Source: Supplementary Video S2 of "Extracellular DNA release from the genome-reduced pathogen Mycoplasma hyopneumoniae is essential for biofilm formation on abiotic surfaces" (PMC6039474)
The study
The authors grow M. hyopneumoniae, a wall-less bacterial pathogen of pigs, on glass and on porcine cells, and study how biofilms form and what the cell types in the population do. Typical cells average about 500 nm across; the authors call cells with diameters upwards of 2 µm large cell variants (LCVs).

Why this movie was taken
To follow an LCV on an abiotic surface in real time. The in vitro work used lab-adapted strain J, grown in Friis medium in glass-bottom dishes; no treatment is stated for this movie. It is a single greyscale phase-contrast view (100x oil objective), with no fluorescent marker visible, in which cells normally look dark. The image is a small square inside a black border, without labels, clock or scale bar. The caption says one image every 5 min over 24 h, played at 5 frames/s; the file has 137 frames, which at 5 min would be about 11.4 h, so the timing, and possibly the match between file and caption, is uncertain.

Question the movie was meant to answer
Do the appearance, shape and size of an LCV change over time, and if so, how?

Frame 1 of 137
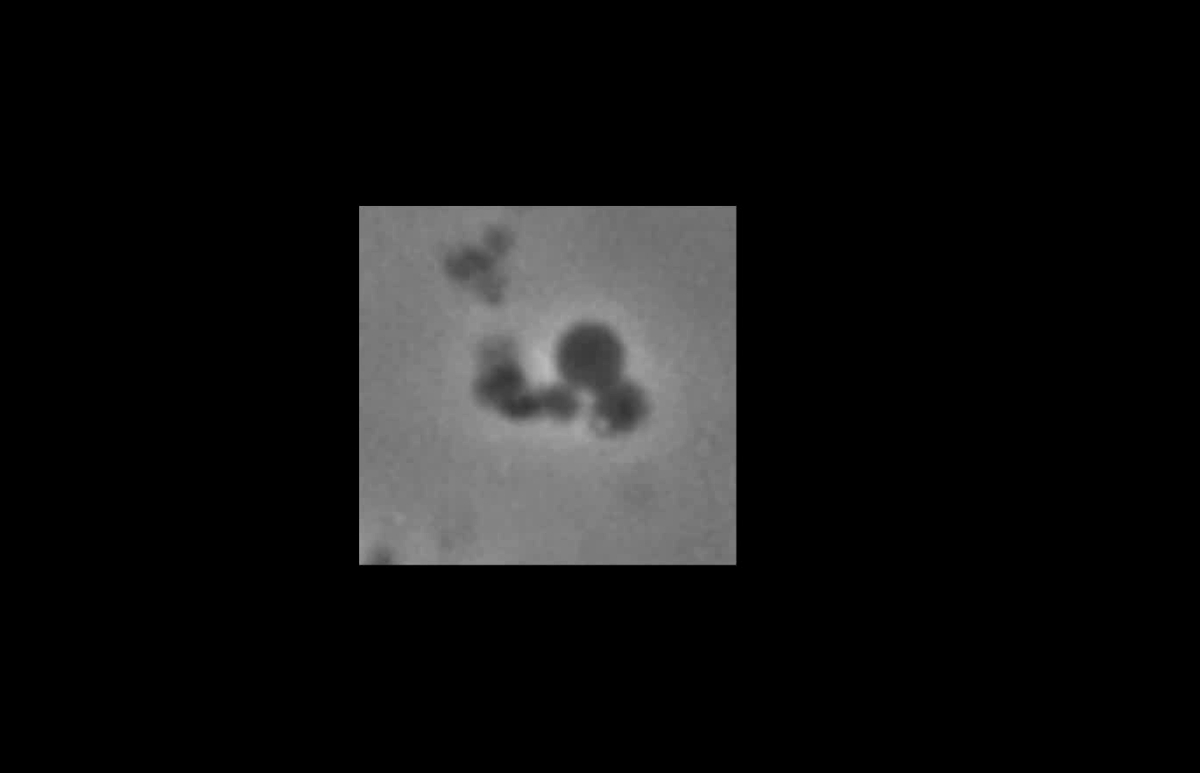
Mycoplasma hyopneumoniae has no cell wall, so a single flexible membrane, stiffened by sterols taken from the medium, holds its cytoplasm. Without a wall to impose a shape, a cell's form depends on membrane area, internal volume, osmotic balance, any internal scaffold and adhesion to glass or neighbours. A large cell variant (LCV) could therefore arise by growth without division, by fusion or by swelling, and a single image cannot separate these. The movie asks whether such a cell holds its form, enlarges, buds, divides or lyses.

Here the likely LCV is a smooth, nearly spherical cell joined to a smaller rounded body, which could be a bud, a daughter or an adhering neighbour. It is roughly twice as wide as the smaller lobes beside it, but without a scale bar I cannot confirm the 2 µm threshold. Its even phase-darkness suggests an intact membrane around dense cytoplasm, as a lysed ghost would look pale. Next to it, a chain of smaller cells forms a curved microcolony, with a fainter body at its far end that is either less dense or out of focus; a separate clump lies beyond. The cells are thus aggregated but sparse, consistent with early surface colonisation rather than mature biofilm.

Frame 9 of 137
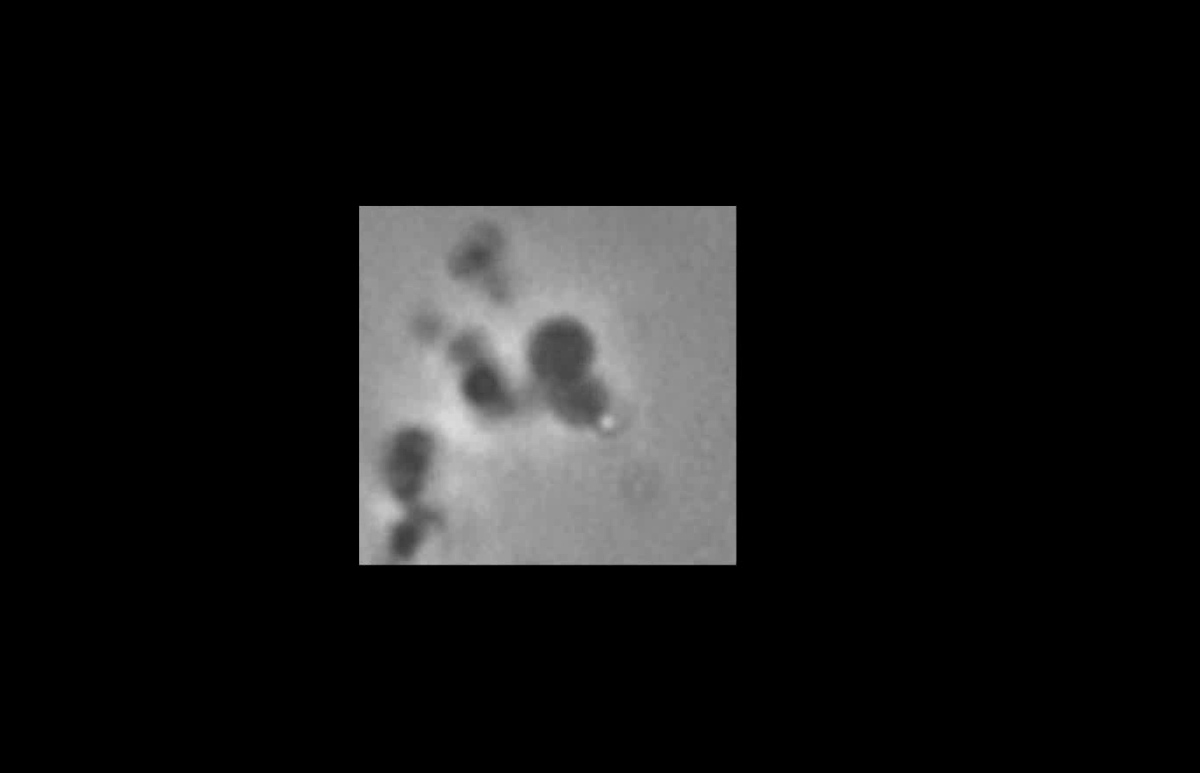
The LCV keeps its size, roundness and even density, so it is neither swelling, shrinking nor lysing; its membrane and volume appear balanced over this interval. Its smaller partner swings around it and, for one early frame, cannot be seen beside it, probably because it lies over or under the LCV or the chain. It then returns and settles against a phase-bright granule. The granule keeps its place relative to the separate clump throughout, even while the partner is away, so it is probably stuck to the glass, and the partner may now adhere there. The contact between partner and LCV broadens late on, most clearly just before the current frame. That could be early fusion, but one body tilting over the other would look similar in projection, and the two outlines remain distinguishable.

The LCV is probably only loosely anchored: it shifts while the clump and the granule hold their places, which argues against simple stage drift. M. hyopneumoniae has no known motility, so Brownian motion or fluid flow probably moves these cells. The neighbouring aggregate that swings in, nearly leaves and returns fits the same explanation; its arrival is not growth. The microcolony's linking cells grow faint, more likely by lifting out of focus than by lysing.

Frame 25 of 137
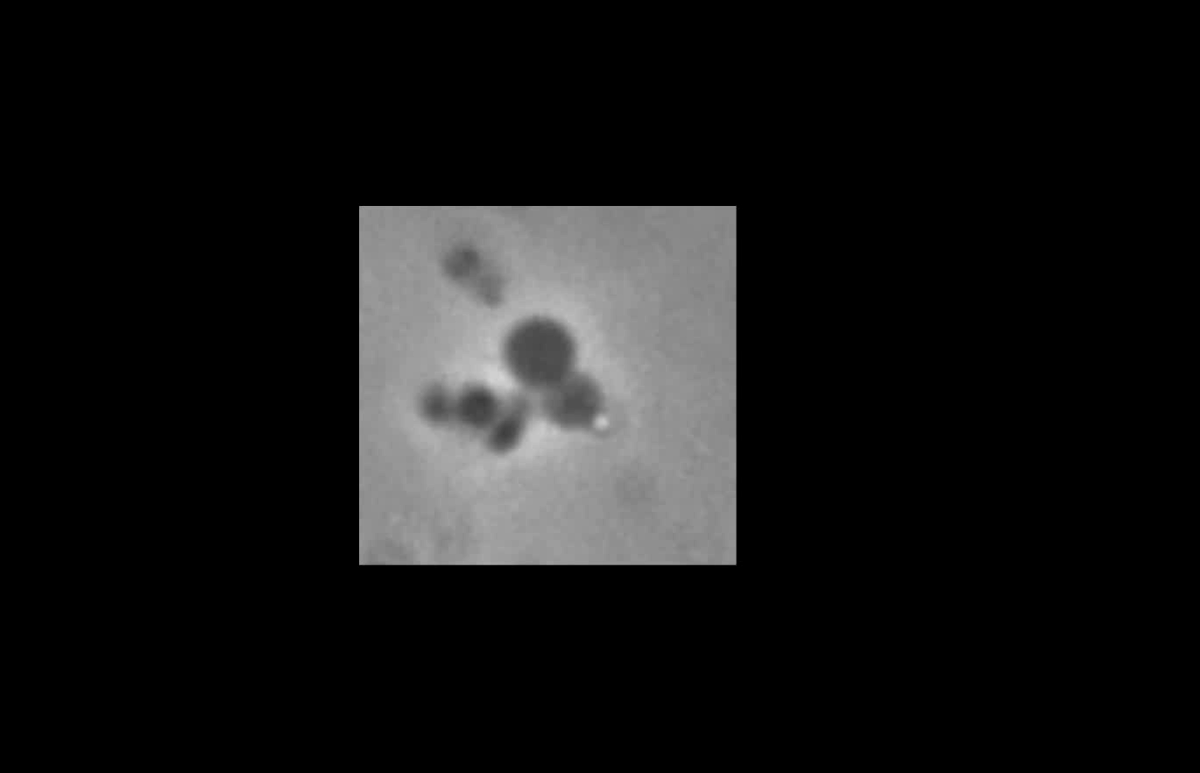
The LCV stays intact, round and evenly dense, and may be slowly enlarging: its diameter rises by just under a tenth, in small steps. For a sphere that would mean roughly a quarter more volume, through growth or water uptake, but flattening on the glass or a focus change could give the same outline. No neighbour merges with it, so visible fusion does not explain the increase.

The partner rounds up and its contact with the LCV narrows to a clear notch, so the earlier broad contact was probably overlap rather than early fusion. It has not separated, and its far edge stays against the immobile granule, so that side is probably held to the glass. The microcolony's linking cells darken again as the chain swings and bends, supporting a return to focus rather than lysis.

The neighbouring aggregate wanders, then disappears abruptly around mid-interval, probably carried away. At about the same time the separate clump goes from three lobes to two; one cell has either detached or tilted out of focus.

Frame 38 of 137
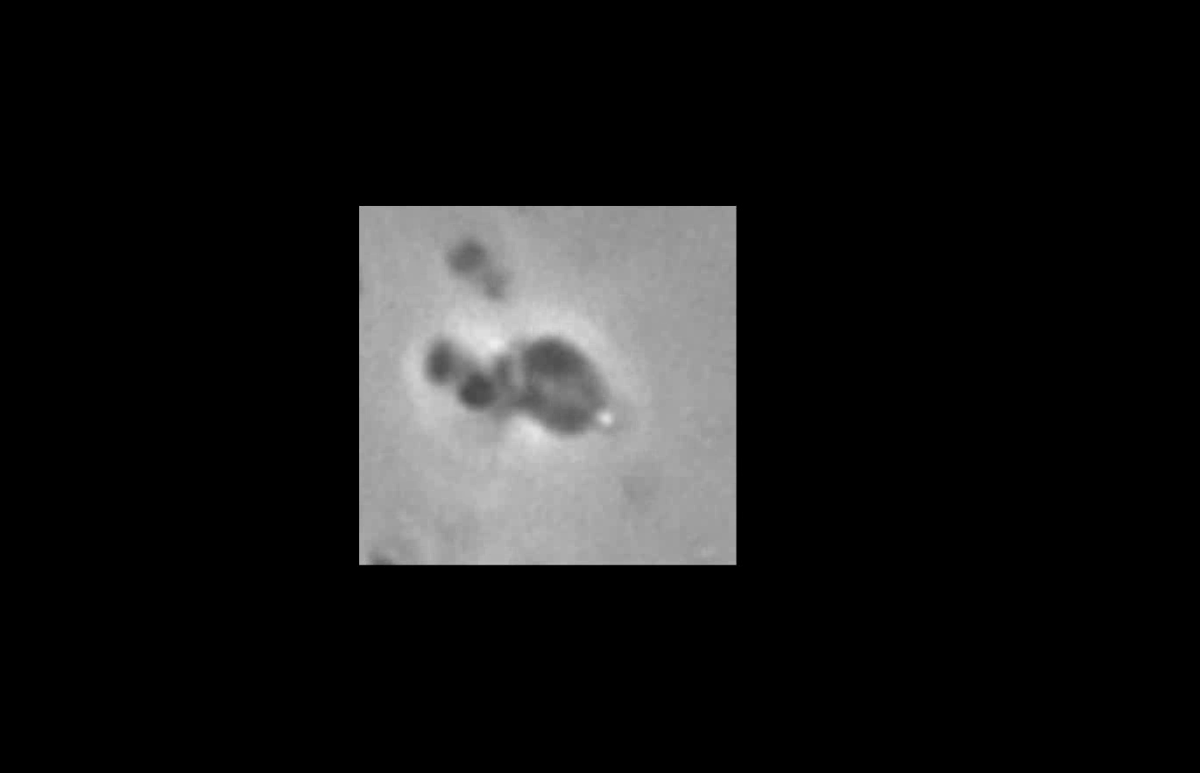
The LCV and its partner have probably fused. The pair keeps its notch through the first few frames, then within a single frame becomes one broad, evenly dense oval with no boundary between the two cells. The cell's edge stays against the immobile granule, so its anchored side is still held there. Overlap is now a weaker explanation, since the single outline persists.

The merged cell does not round up. One frame after joining, its centre pales inside a denser rim as the microcolony presses against its side. It then indents into a bean, compacts for one frame into an evenly dense wedge, and pales and indents again toward the microcolony. Two fused spheres have more membrane than a single sphere of their combined volume needs, so without a wall the cell could be floppy, and the pale centre could be a thin, dimpled region that comes and goes. The brief return to even density argues against a lasting loss of cytoplasm; a vacuole or flattening on the glass could still look similar.

The microcolony now touches the cell's indented side, perhaps deforming it. Its elongated cell swings outward and fades, probably by leaving focus.

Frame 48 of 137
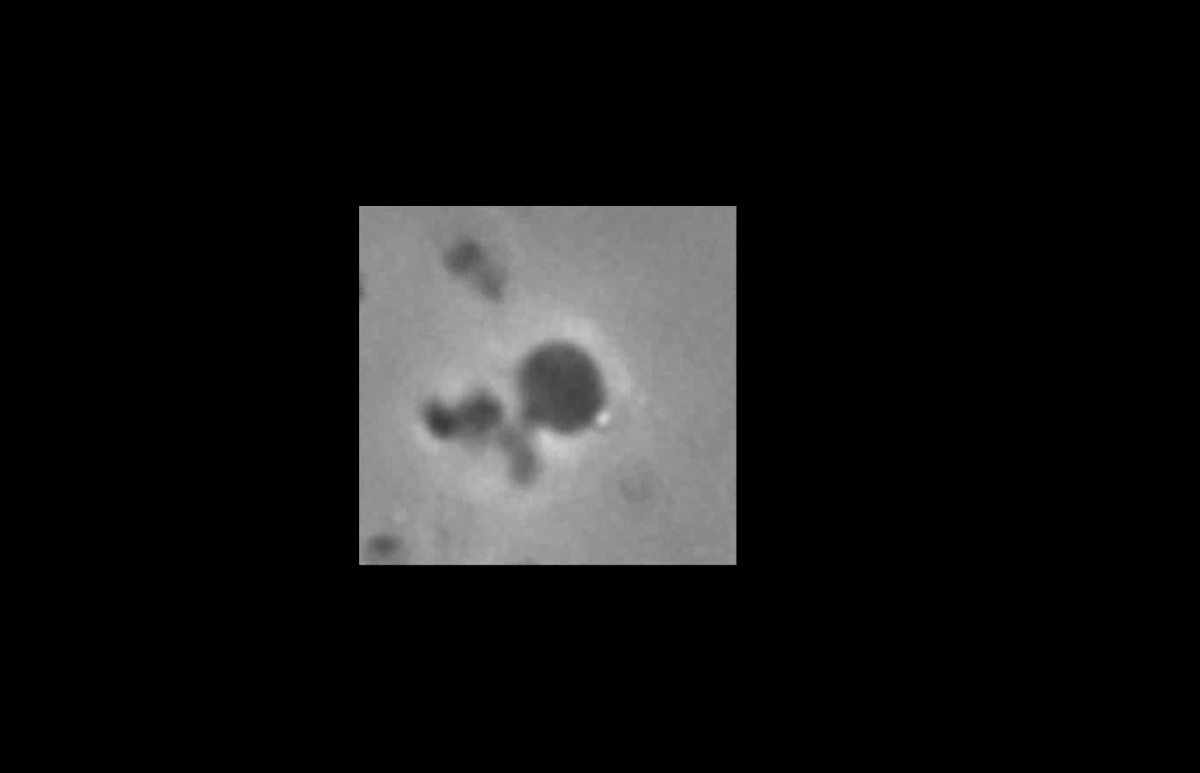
The merged cell completes its change into a single rounded LCV. It stays bent around a pale indentation at first, then the dent fills and the outline rounds quickly, within about three frames. Its interior is now evenly dense. The whole field also dims, so this evenness is better evidence than the darkness itself. Recovery makes the partial cytoplasm loss I considered earlier unlikely and favours a thin, reversible dimple, though a vacuole that emptied remains possible.

The rounded cell is only slightly wider, by about 4%, than the sphere the two cells would make at constant volume, which supports fusion. Rounding needs excess membrane to be taken up or removed. Water entry or growth alone would have to add over a third to the volume, more than this width suggests, so membrane was probably also shed or folded away. A cup-shaped cell turning could also look round, but its centre should then stay paler. The cell stays in the same place beside the immobile granule, so it is the same cell.

The microcolony's elongated cell reappears and swings beneath the chain, supporting the idea that it had left focus. The LCV ends slightly pointed toward it, probably pulled by adhesion; nothing clearly shows budding.

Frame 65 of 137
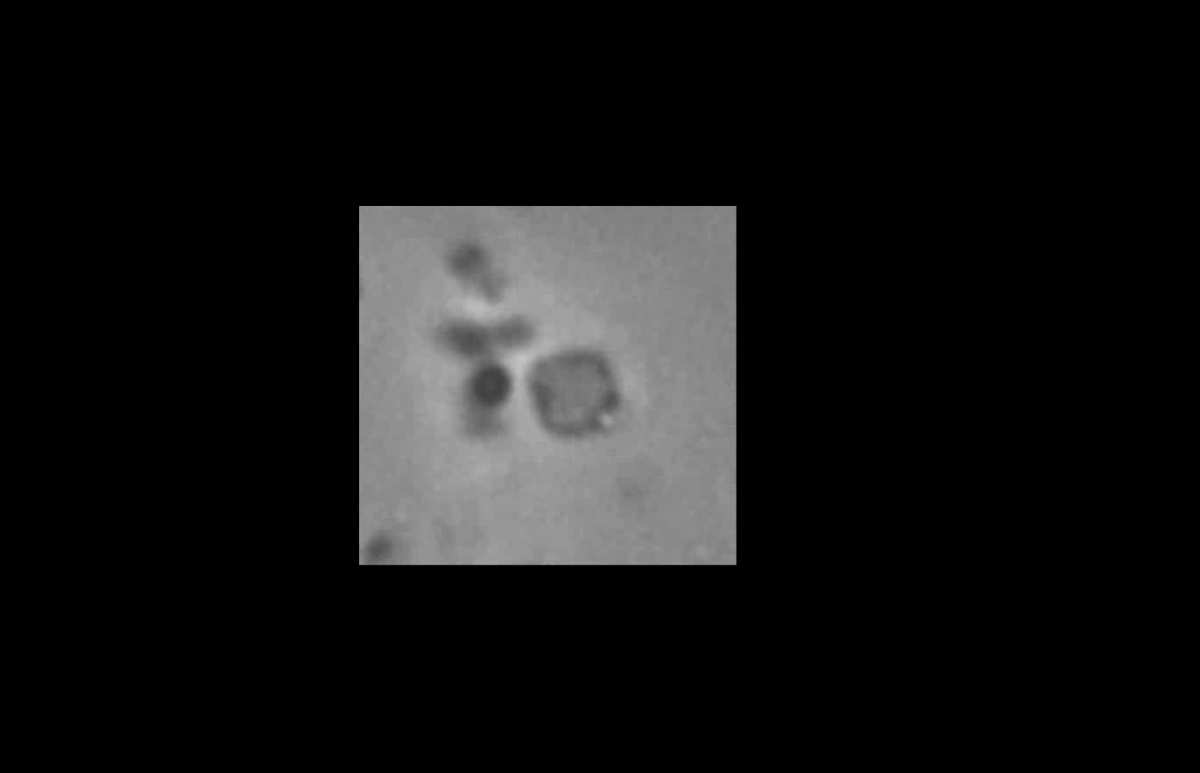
The LCV abruptly loses most of its density and probably becomes a ghost, a largely emptied cell still bounded by its membrane. It stays dark for two frames, its pointed side sharpening into a notch as the chain swings past. Then, between two consecutive frames, it turns into a round, even, pale disc: the darkness of its centre against the medium falls by more than half while its width changes by only a few percent. Nearby small cells stay as dark as before, so neither lighting nor a general focus shift explains this. Ribosome-rich cytoplasm makes bacteria phase-dark, and in E. coli its loss after osmotic rupture leaves pale ghosts (PMC3869158). Sudden leakage through a failed membrane therefore fits best. Flattening alone should have widened the cell, and a vacuole would push cytoplasm aside rather than lighten the whole cell; no tear or released material is visible.

Paling then continues more slowly, until the centre is nearly as light as the medium inside a darker rim, with uneven dark patches. Only late does the round outline become angular, with straighter sides, suggesting a slack membrane held at adhesion points. The continuous rim shows that the envelope has not broken apart. My earlier note treated the dense, rounded state as a completed recovery; it was temporary.

The microcolony rearranges and briefly touches the LCV, possibly deforming it, but no cell visibly fuses or buds.

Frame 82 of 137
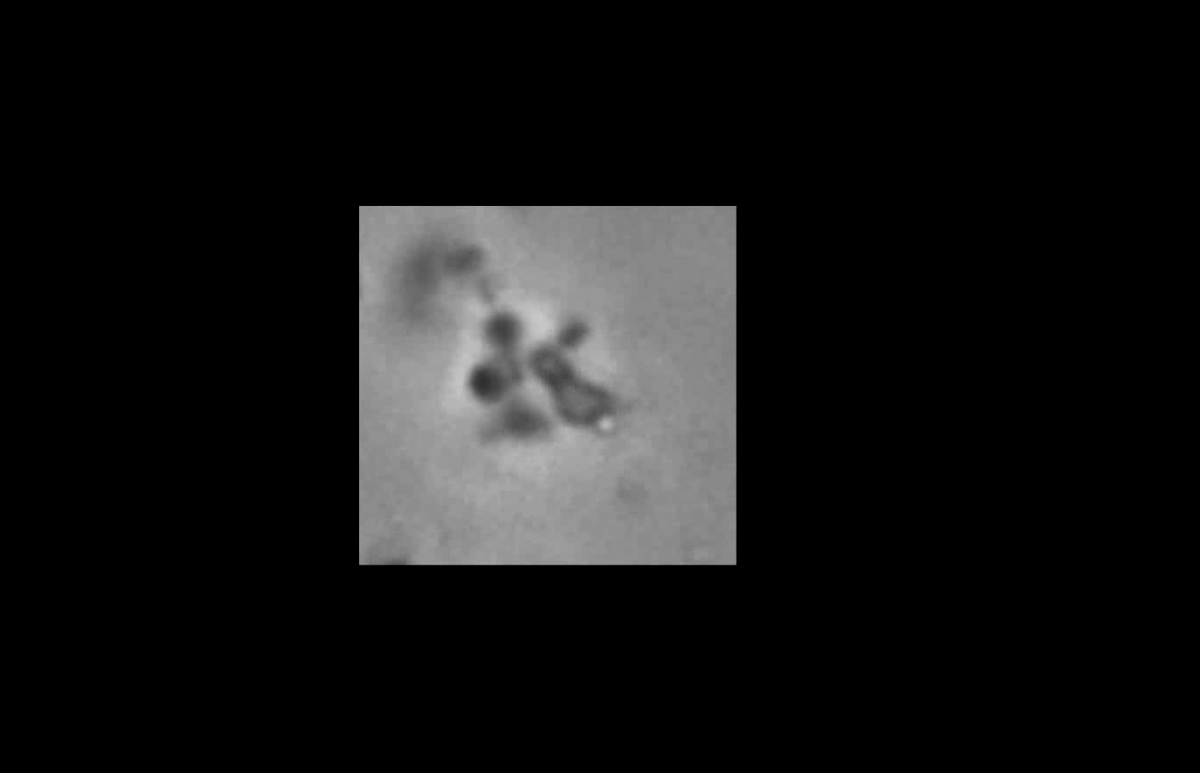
The LCV's pale envelope is crumpling into a two-lobed remnant, probably because its slack membrane folds inward and its thin, spread regions retract. It keeps its broad, angular form at first, then within about three frames a deep notch opens on the side facing away from the microcolony. The notch widens and leaves two arms with dark tips, and the body narrows to a waisted form covering roughly three-quarters of its former area. Its rim and waist darken as it compacts, so its total darkness does not fall. That favours retraction into a thicker body over further loss of contents, though a turn edge-on could also shrink the outline. The continuous rim shows a lasting envelope, but an emptied cell would keep one too, so it says little about viability.

The lower end stays against the immobile granule, so it is probably anchored there, and a faint strand beside it may be a retraction tether. A small dark body now sits just beyond the opposite lobe, where the arm's dark tip lay one frame ago, so it is probably the arm's end, pinched off or joined by a neck too thin to see. A similar free cell that appeared briefly nearby leaves a passing neighbour possible. The waist could suggest division, but the two lobes remain connected and an emptied cell would be unlikely to divide.

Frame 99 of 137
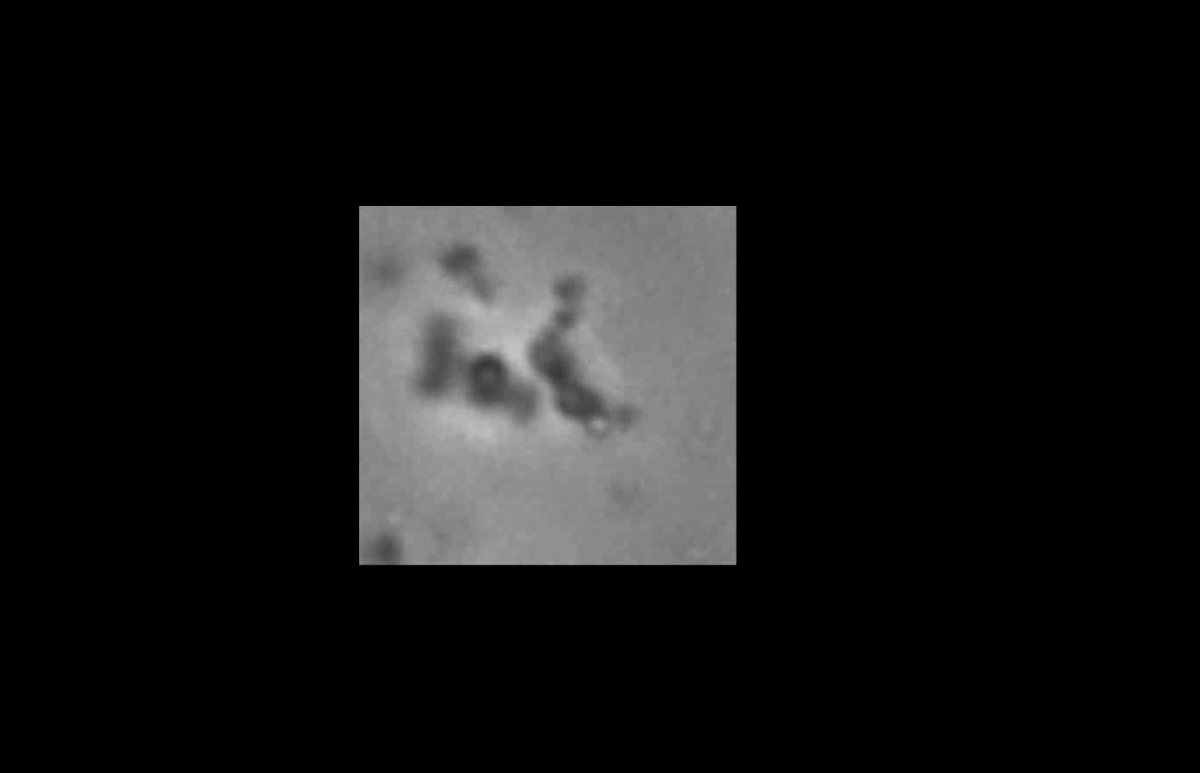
The LCV keeps compacting into a chain-like form, probably as slack membrane retracts and thin regions thicken. Its lower lobe narrows and its pale centres darken gradually, while the waist persists without severing, so division is not shown.

The small dark body beyond the opposite lobe now looks attached: it meets the lobe tip within about six frames, then appears as two beads that swing aside and back while their base stays put. This favours a flexible tether or adhesion over the free fragment I considered earlier. The second bead could have been tilted out of view, a newly adhering cell, or part of a membrane arm that beaded, as thin membrane tubes can do elsewhere.

Late in the interval, a small rounded body appears beside the anchored granule, where the faint strand lay. It may be a bud or a refilled strand, but an arriving cell is possible. The microcolony's cells rearrange without visible fusion; the round cell's intermittent pale centre probably reflects focus or overlap.

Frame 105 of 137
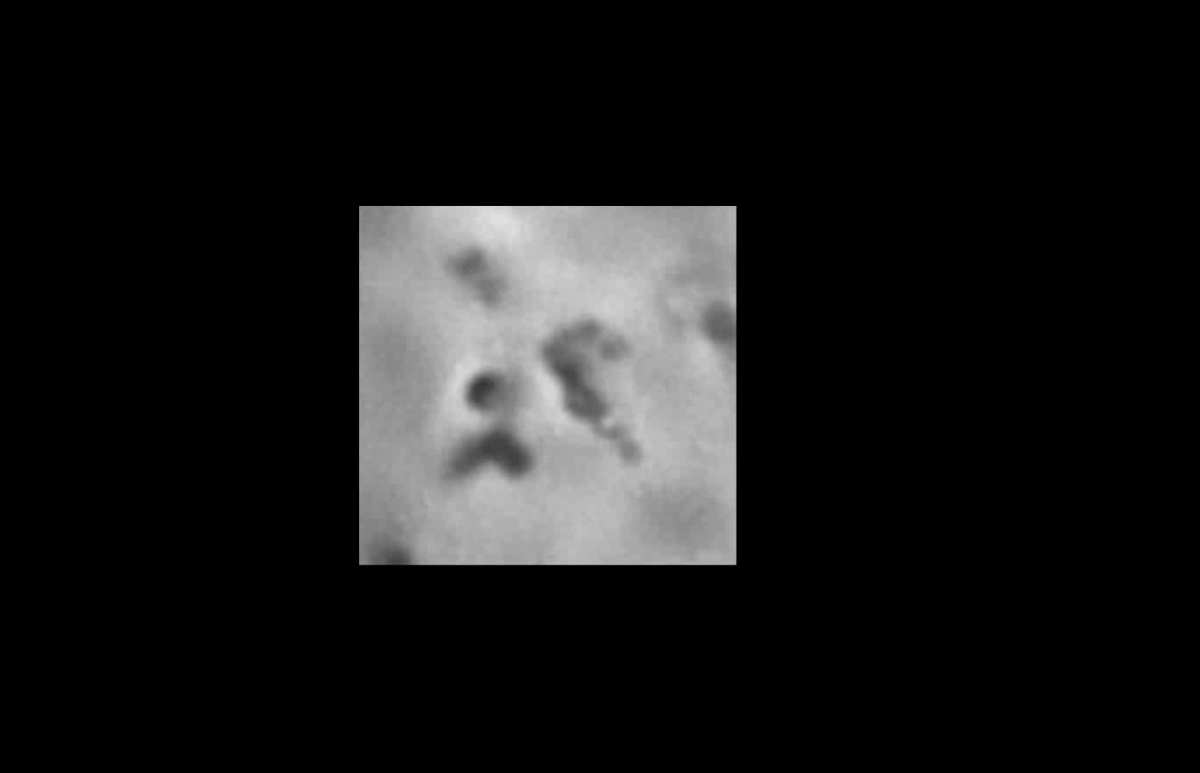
The former LCV now behaves as an anchored body with flexible, beaded extensions at both ends. Its waisted middle holds nearly still, while the upper two-bead arm rocks and then, within one frame, folds sharply into a hook. The beads stay linked through this bend, favouring a pliable membrane tube or tightly adhering cells over a rigid filament.

The small body beyond the granule remains attached throughout. It then swings into line with the chain on a narrow neck, making a chance passing cell less likely. It could be a bud or a drawn-out piece of LCV membrane, but nothing pinches off. Brownian motion or flow probably drives both swings, and the paler final frame limits judgement of cell density.

The microcolony's bent cells swing repeatedly to opposite sides of its round cell, which is probably the anchor. Their shifting overlap may explain its intermittent pale centre. Another dark cell or clump arrives farther away, adding to the population without local division.

